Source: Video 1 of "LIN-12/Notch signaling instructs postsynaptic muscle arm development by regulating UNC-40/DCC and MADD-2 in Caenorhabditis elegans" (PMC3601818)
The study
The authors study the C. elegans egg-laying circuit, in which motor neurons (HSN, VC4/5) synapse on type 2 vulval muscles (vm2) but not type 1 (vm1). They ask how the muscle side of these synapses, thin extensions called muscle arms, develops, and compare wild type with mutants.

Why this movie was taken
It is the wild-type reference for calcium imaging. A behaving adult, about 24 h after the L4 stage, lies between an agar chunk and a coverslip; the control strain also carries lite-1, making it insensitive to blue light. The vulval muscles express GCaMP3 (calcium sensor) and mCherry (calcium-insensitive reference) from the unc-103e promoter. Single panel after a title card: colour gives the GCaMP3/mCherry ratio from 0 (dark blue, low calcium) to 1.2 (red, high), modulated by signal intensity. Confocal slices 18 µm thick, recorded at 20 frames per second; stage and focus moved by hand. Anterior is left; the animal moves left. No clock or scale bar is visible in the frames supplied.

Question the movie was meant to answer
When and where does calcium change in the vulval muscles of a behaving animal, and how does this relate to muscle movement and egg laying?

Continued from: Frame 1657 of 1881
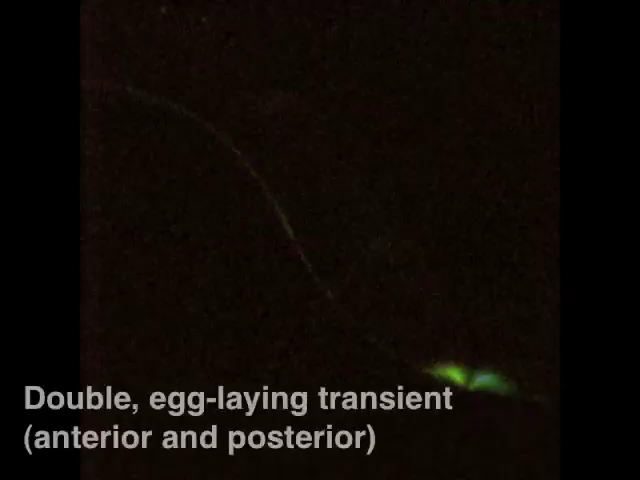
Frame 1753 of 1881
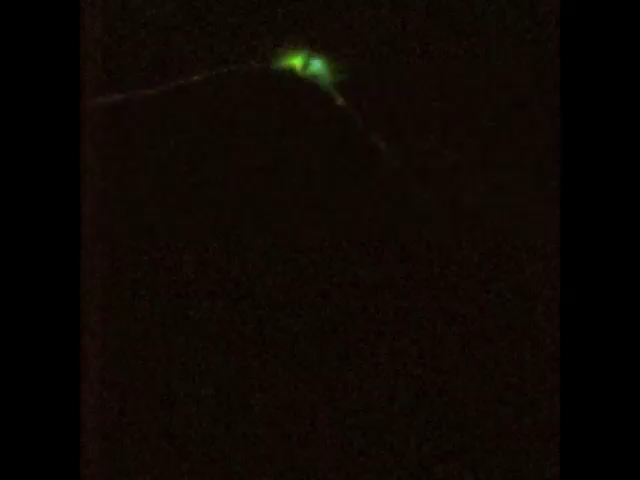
The vulval muscles turn an anterior-led start into a strong joint calcium transient that opens the vulva, then recover. By about frame 1677 the posterior group has nearly caught up, and by 1689 to 1701 the GCaMP3/mCherry ratio is high through the bulk of both groups. This rapid catch-up argues against the lasting posterior calcium-channel inactivation I suggested; any refractoriness was brief. A shared HSN or VC volley onto both sides would fit.

Around the peak the groups draw apart as compact masses. The gap widens from frame 1689 to three or four times its closed width at 1697, about three quarters of the earlier clear opening, and is nearly closed by 1705, about 0.3 s later. As before, it shuts while calcium is still near its peak, which fits an egg passing, in line with the authors' label, though release itself is not visible. This opening came with a lower ratio than the failed one, so calcium reported across each group does not set how far the lips part.

The posterior group falls first, by frame 1721, while the anterior stays high and remains moderate at 1753. The side that started first now ends last, the reverse of the previous recovery, so neither group is intrinsically slower to clear calcium. Local drive probably sets how long entry lasts on each side.

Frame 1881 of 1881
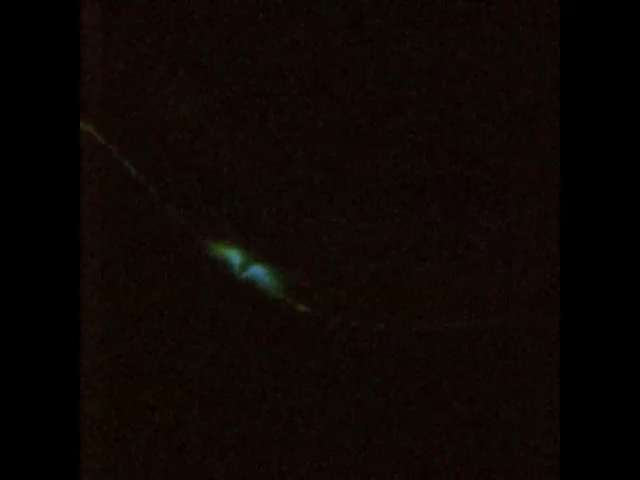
Both vulval muscle groups finish recovering from the last egg-laying transient, and the anterior one then begins a weak rise of its own. The anterior group, which was still moderate, loses most of its raised GCaMP3/mCherry ratio within about 1 s, and both groups are low by frame 1796. The whole fall from the peak takes about 3 s, much as after the clear opening, so calcium clearance by pumps and exchangers probably works at a similar rate each time. The anterior group's later finish was therefore only a brief lag.

Both groups then stay low for about 1.5 s while the body bends and carries the vulva along. From about frame 1849 the anterior ratio rises slightly and stays up for the last second. The rise is clearest at the outer end but also present nearer the gap, while the posterior group stays at rest. This is probably a small one-sided twitch, showing again that one group can be excited without the other.

The gap remains narrow, as in a closed vulva. The recording ends too soon to tell whether the twitch will grow or the active bout is over.

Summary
The vulval muscles work as a two-sided valve: calcium entry drives contraction, anterior and posterior groups pull apart to open the vulva, and calcium clearance returns them to rest. Times count 30 file frames per second, because the 20-per-second recording appears to have been fitted to that rate by repeating frames, and include the title card.

The muscles began near rest. The posterior group fired alone from about 8 s, then again at 12 s, joined by the anterior group at 13 s. A stronger joint rise became near-maximal at 15 to 16 s but opened the vulva only partly. After partial recovery, another began by 20 s; the anterior group dipped, recovered, and at 23 s both groups pulled far apart. The gap had largely closed about 0.1 s later, before calcium fell.

Calcium returned to near rest by 26 s and stayed low for about 15 s, apart from a doubtful posterior flicker, although the body kept bending. A weak, posterior-first twitch in both groups appeared at 42 s, a joint transient without opening at 51 to 54 s, and an anterior-led, labelled egg-laying transient from 55 s, with a second clear, brief opening near 57 s. Both groups were back near rest by 60 s, and a weak anterior rise had begun at the end.

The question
The movie answers partly. Calcium rises either in one group (frames 245 to 321) or in both (401 to 421, 1269 to 1281, 1534 to 1569), and one-sided or moderate joint activity does not visibly open the vulva. Clear openings accompany strong calcium through both groups (701, 1697) and end within a few tenths of a second, while calcium is still high. Strong joint calcium is not sufficient, however: at frames 441 to 477 the gap only about doubles. The strong joint transients peaked near the same end of the bending swing, as expected from other work in which these transients are phased with body bends (PMC5142809), but several similar swings passed without one (788 to 1221).

Egg release is inferred from labels and opening, because eggs are unlabelled. Vm1 and vm2 cannot be separated, motor neuron activity is not recorded, and this is one animal.

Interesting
1. Opening does not follow peak calcium: the failed transient (461 to 485) reached a higher ratio than the one that opened the vulva at 1697, and about the same as at 701. Differences in vm1 and vm2 recruitment, body posture or egg position could decide success; in other work release came only with combined vm1 and vm2 transients (PMC6363226). The contrast is clear, the cause unknown. Volumetric calcium imaging with cell-specific sensors and brightfield views of eggs could test it.

2. The leading side switches: posterior at 374 and 1249, anterior slightly at 1517 and clearly at 1645, with no clear leader at 429. This argues against a fixed pacemaker. The two groups are reported to be linked only by HSN synapses on their muscle arms (PMC6363226), so shared motor input probably joins them. The paper's lin-12 mutant movie agrees: one group often reaches a high ratio while the other stays low. I am moderately sure of the switching. Imaging HSN and VC together with the muscles could show which input leads.

3. After the failed opening the muscles refired within about 3 s; after the first clear opening they stayed quiet for about 15 s. Egg release may reduce a stretch signal from the uterus or excite uv1 cells, whose tyramine is known to inhibit HSN (PMC5142809), or motor drive may simply have waned. This is speculative, from one comparison. Comparing many intervals after failed and successful openings, in wild type and in animals lacking tyramine or eggs, would test it.

